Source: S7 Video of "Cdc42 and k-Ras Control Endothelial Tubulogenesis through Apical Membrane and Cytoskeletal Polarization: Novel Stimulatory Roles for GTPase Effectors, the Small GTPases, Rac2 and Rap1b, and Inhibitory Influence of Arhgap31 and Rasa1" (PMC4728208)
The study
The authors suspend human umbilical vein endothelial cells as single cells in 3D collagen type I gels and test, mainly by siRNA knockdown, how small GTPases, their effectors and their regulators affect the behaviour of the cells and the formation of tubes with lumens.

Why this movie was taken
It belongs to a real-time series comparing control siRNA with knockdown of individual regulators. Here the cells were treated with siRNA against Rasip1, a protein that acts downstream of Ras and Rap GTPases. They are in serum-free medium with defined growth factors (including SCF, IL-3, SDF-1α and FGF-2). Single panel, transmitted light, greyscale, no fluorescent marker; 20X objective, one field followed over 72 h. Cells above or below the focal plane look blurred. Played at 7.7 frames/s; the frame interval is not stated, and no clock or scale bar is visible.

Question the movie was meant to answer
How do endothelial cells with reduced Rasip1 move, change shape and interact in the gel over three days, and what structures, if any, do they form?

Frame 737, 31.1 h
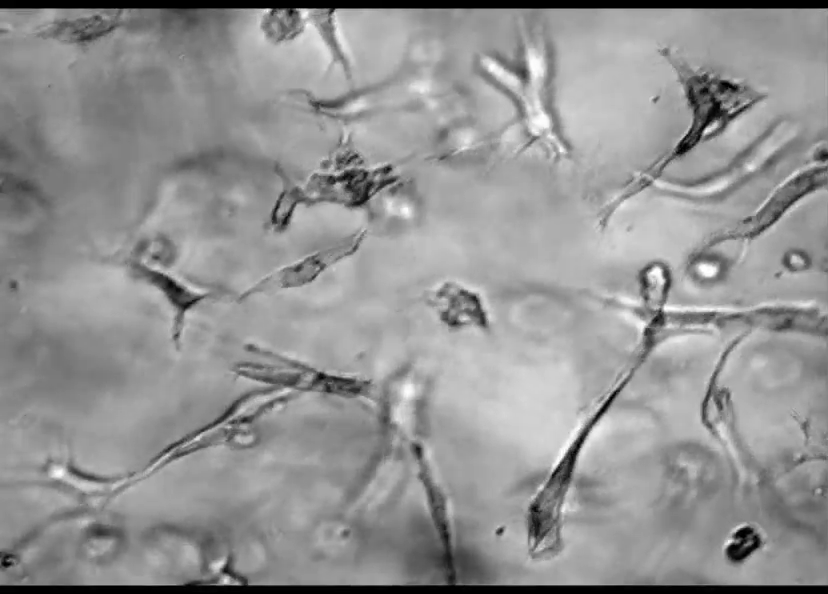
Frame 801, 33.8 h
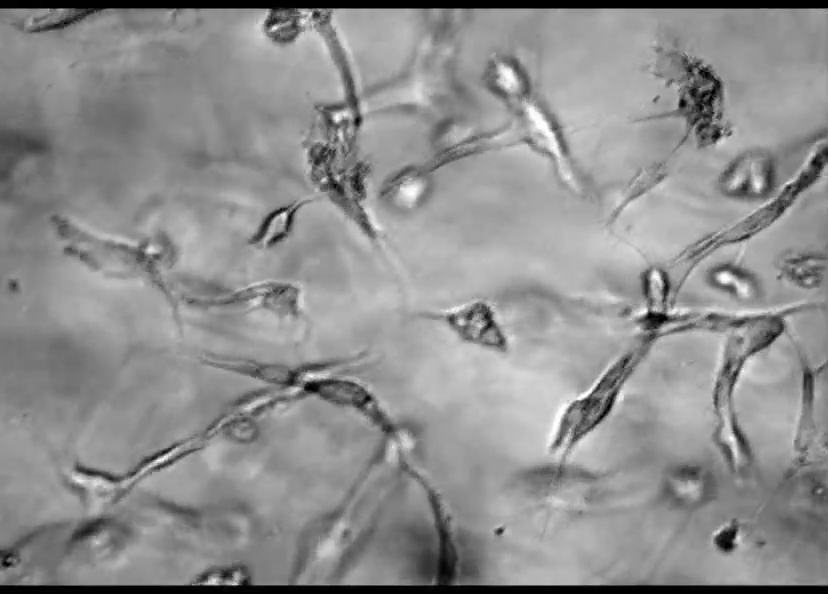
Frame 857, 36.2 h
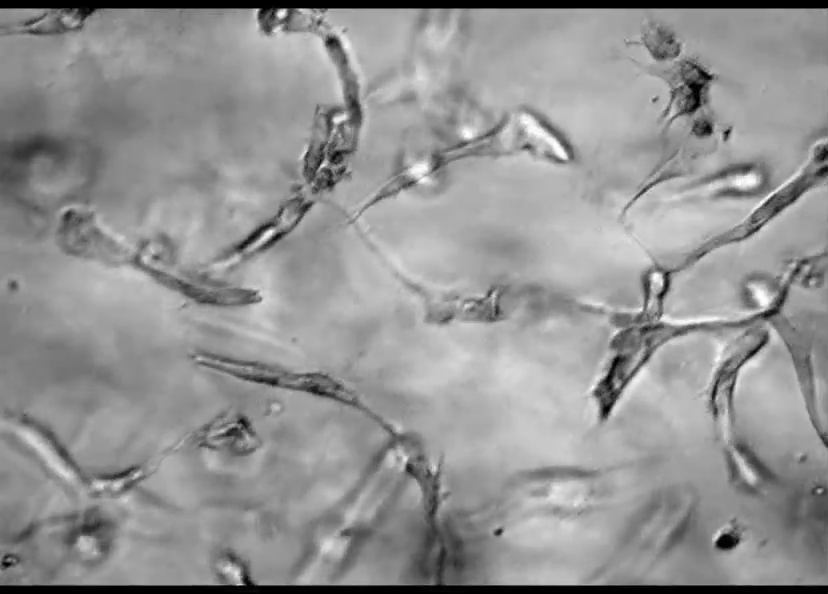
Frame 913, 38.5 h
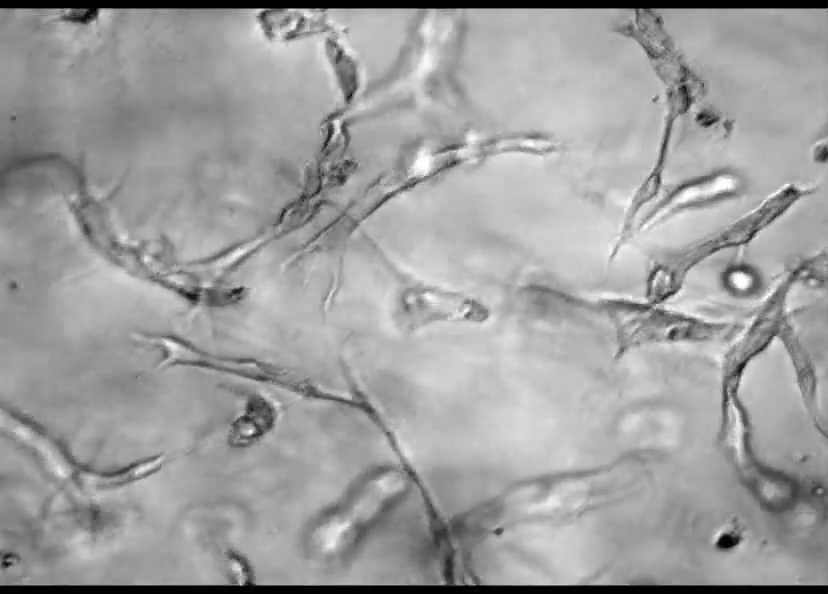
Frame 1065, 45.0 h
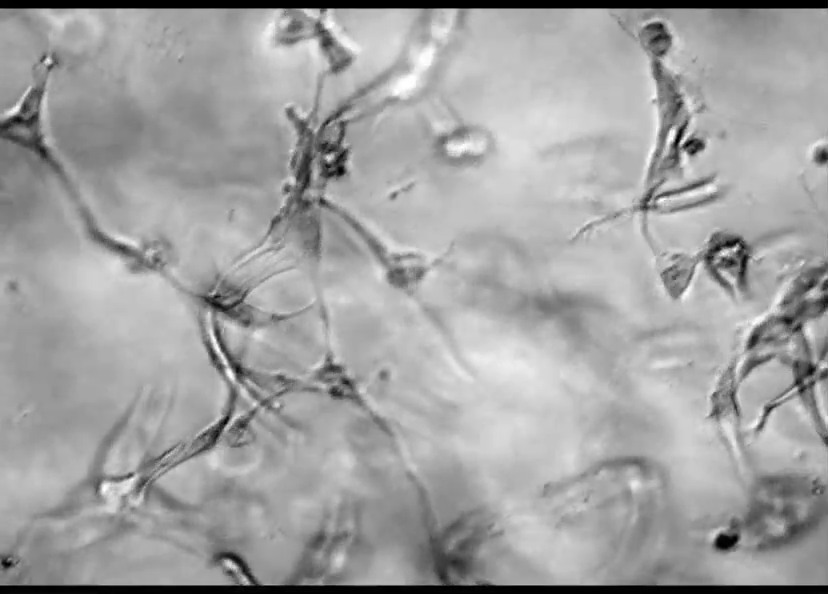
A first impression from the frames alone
A sharp compartment swells and is lost within about an hour. Seen: a crisp, dark-rimmed pale compartment is obvious at 41.1 h and gone at 43.2 h; the notes timed growth from 40.4 h and opening by 41.7 h. The arm then shortens and merges into the junction by 45.0 h. Established: vacuole fusion contributes to lumen formation in this type of assay. Inference: a large vacuole or early lumen may have vented or been squeezed shut, and its loss precedes the arm's collapse, suggesting that failed pressurisation and mechanical failure may be coupled. A gel gap briefly enclosed by two cells is possible.

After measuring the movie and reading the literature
Short-lived vacuole-like chamber in a vessel-forming cell
In one vessel-forming cell treated to reduce the protein Rasip1, a clear chamber swelled, opened at one side and vanished in a little over an hour, but look-alike chambers come and go in both control movies too, so it is not evidence of a special failure.

What could not be tested comes first. Transmitted light shows neither membrane nor fluid nor RhoA activity, so the nature and cause of this event stay open. A rate comparison with controls failed because automatic detection was dominated by rounded cells and edge hits. The raw track count was highest in the Rasip1 movie, so a higher rate after knockdown is neither shown nor excluded.

Endothelial cells in collagen make vessels partly by filling with fluid vacuoles that fuse into a lumen. The first reader saw a pale, dark-rimmed compartment swell and vent beside a junction, followed by loss of the arm that carried it.

The event is real. It is a small bright spot at 40.4 h, reaches 448 px at 41.2 h, and is gone as a closed object at 41.6 h. Nearby structures stay still and sharp. It does not shrink away: strands cross it, its lower wall fades, and the space becomes continuous with its surroundings.

A bright inclusion was carried inside the same cell for about 1.5 h, and the compartment opened just behind it. That favours a vacuole or early luminal pocket, about 60%. The inclusion dims before the compartment appears, and the ending is also what a gap between two strands would show; a plain gap forms at this junction at about 44.4 h, when the arm swings onto a branch. I give the gap about 35%.

Coupling to arm loss is not supported. The tip holds until about 42.5 h, then retracts over about 1.5 h, so the order fits, in one case. But the cell body had been moving to the junction since about 38.5 h. Of three comparison events that I followed, none retracted within about an hour: two cords were still in place 3.8 h later, and one control process persisted for 3.0 h before thinning or leaving focus.

Look-alikes appear in 4 of 4 other movies: both controls, RhoA knockdown, where tubes form, and less cleanly Arhgap29 knockdown. These are one chosen example per movie, so they show presence, not frequency.

The source paper already states the general behaviour: the legend of this movie says lumen attempts are rapidly collapsed, and Fig 6C and S3 Fig A show the endpoint, cords. Fish lacking rasip1 also have transient intracellular luminal pockets and collapsed junctional rings (PMC8380458). What remains new is the timing of one event and the caution from controls. The finding is ordinary and scores low.

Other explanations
(1) Gap of gel or fluid between two strands of a forked cell end, closed then reopened: about 35%. For: widens on the junction side, crossing strands from f976, lower wall lost to the outside; a plain gap forms at the same junction at f1045-1057 when the arm swings onto a branch. Against: starts small and round within a dark cell body, behind an inclusion carried in it. (2) A hole stretched open in the thinning cell as its contents move right: overlaps with both and is not separable here; the right border keeps moving right while the left border shifts left until 41.1 h. (3) Focus change, drift or compression artefact: under 5%; neighbours stay sharp. (4) Rasip1-specific, RhoA-driven venting, as a cause added to reading 1: under 10%; look-alikes in 2 of 2 controls and with RhoA reduced, although a higher rate after knockdown is not excluded.

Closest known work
Nearest: PMC4728208 (source, opened): same cells and knockdown, rapid collapse of lumen attempts stated for this movie; no timing or single event. PMC8380458 (opened): zebrafish rasip1 mutants show transient intracellular luminal pockets outside the junctional ring that later merge into the anastomotic compartment, and collapsed junctional rings in about 34% of events; same protein and transient vacuole-like pockets near junctions, but in vivo with markers, and the pockets merge instead of opening outward. PMC11550478 (opened at matching passages): rasip1 mutants have raised apical contractility and part of the junctional rings collapse; no vacuole timing. PMC7307772 (opened at matching passages): labelled intracellular vacuoles fuse to form lumens in this assay; not their loss with Rasip1 knockdown. PMC9944300 (abstract only): inverse-bleb model of giant vacuoles, a looser analogue. Left as new: only the timing of one event and the note that look-alikes occur in the paper's controls.

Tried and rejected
Leftmost-contrast tip tracker was unreliable; replaced by a connected dark-body tracker plus kymograph. First detection run timed out, rerun. The detector found the target (f961-970) but its hits (87 tracks in S7; 26 and 31 in controls; 59 in S6; 72 in S3) include many rounded cells, image-edge and repeat hits, so no rate comparison was made. S7 has more raw tracks than any other movie, which if taken at face value would favour a Rasip1 effect; most of those sampled are rounded or out-of-focus cells and edge hits, so I do not use it. Drift and focus artefact rejected. Loss leading to retraction tested in three other movies and not repeated.

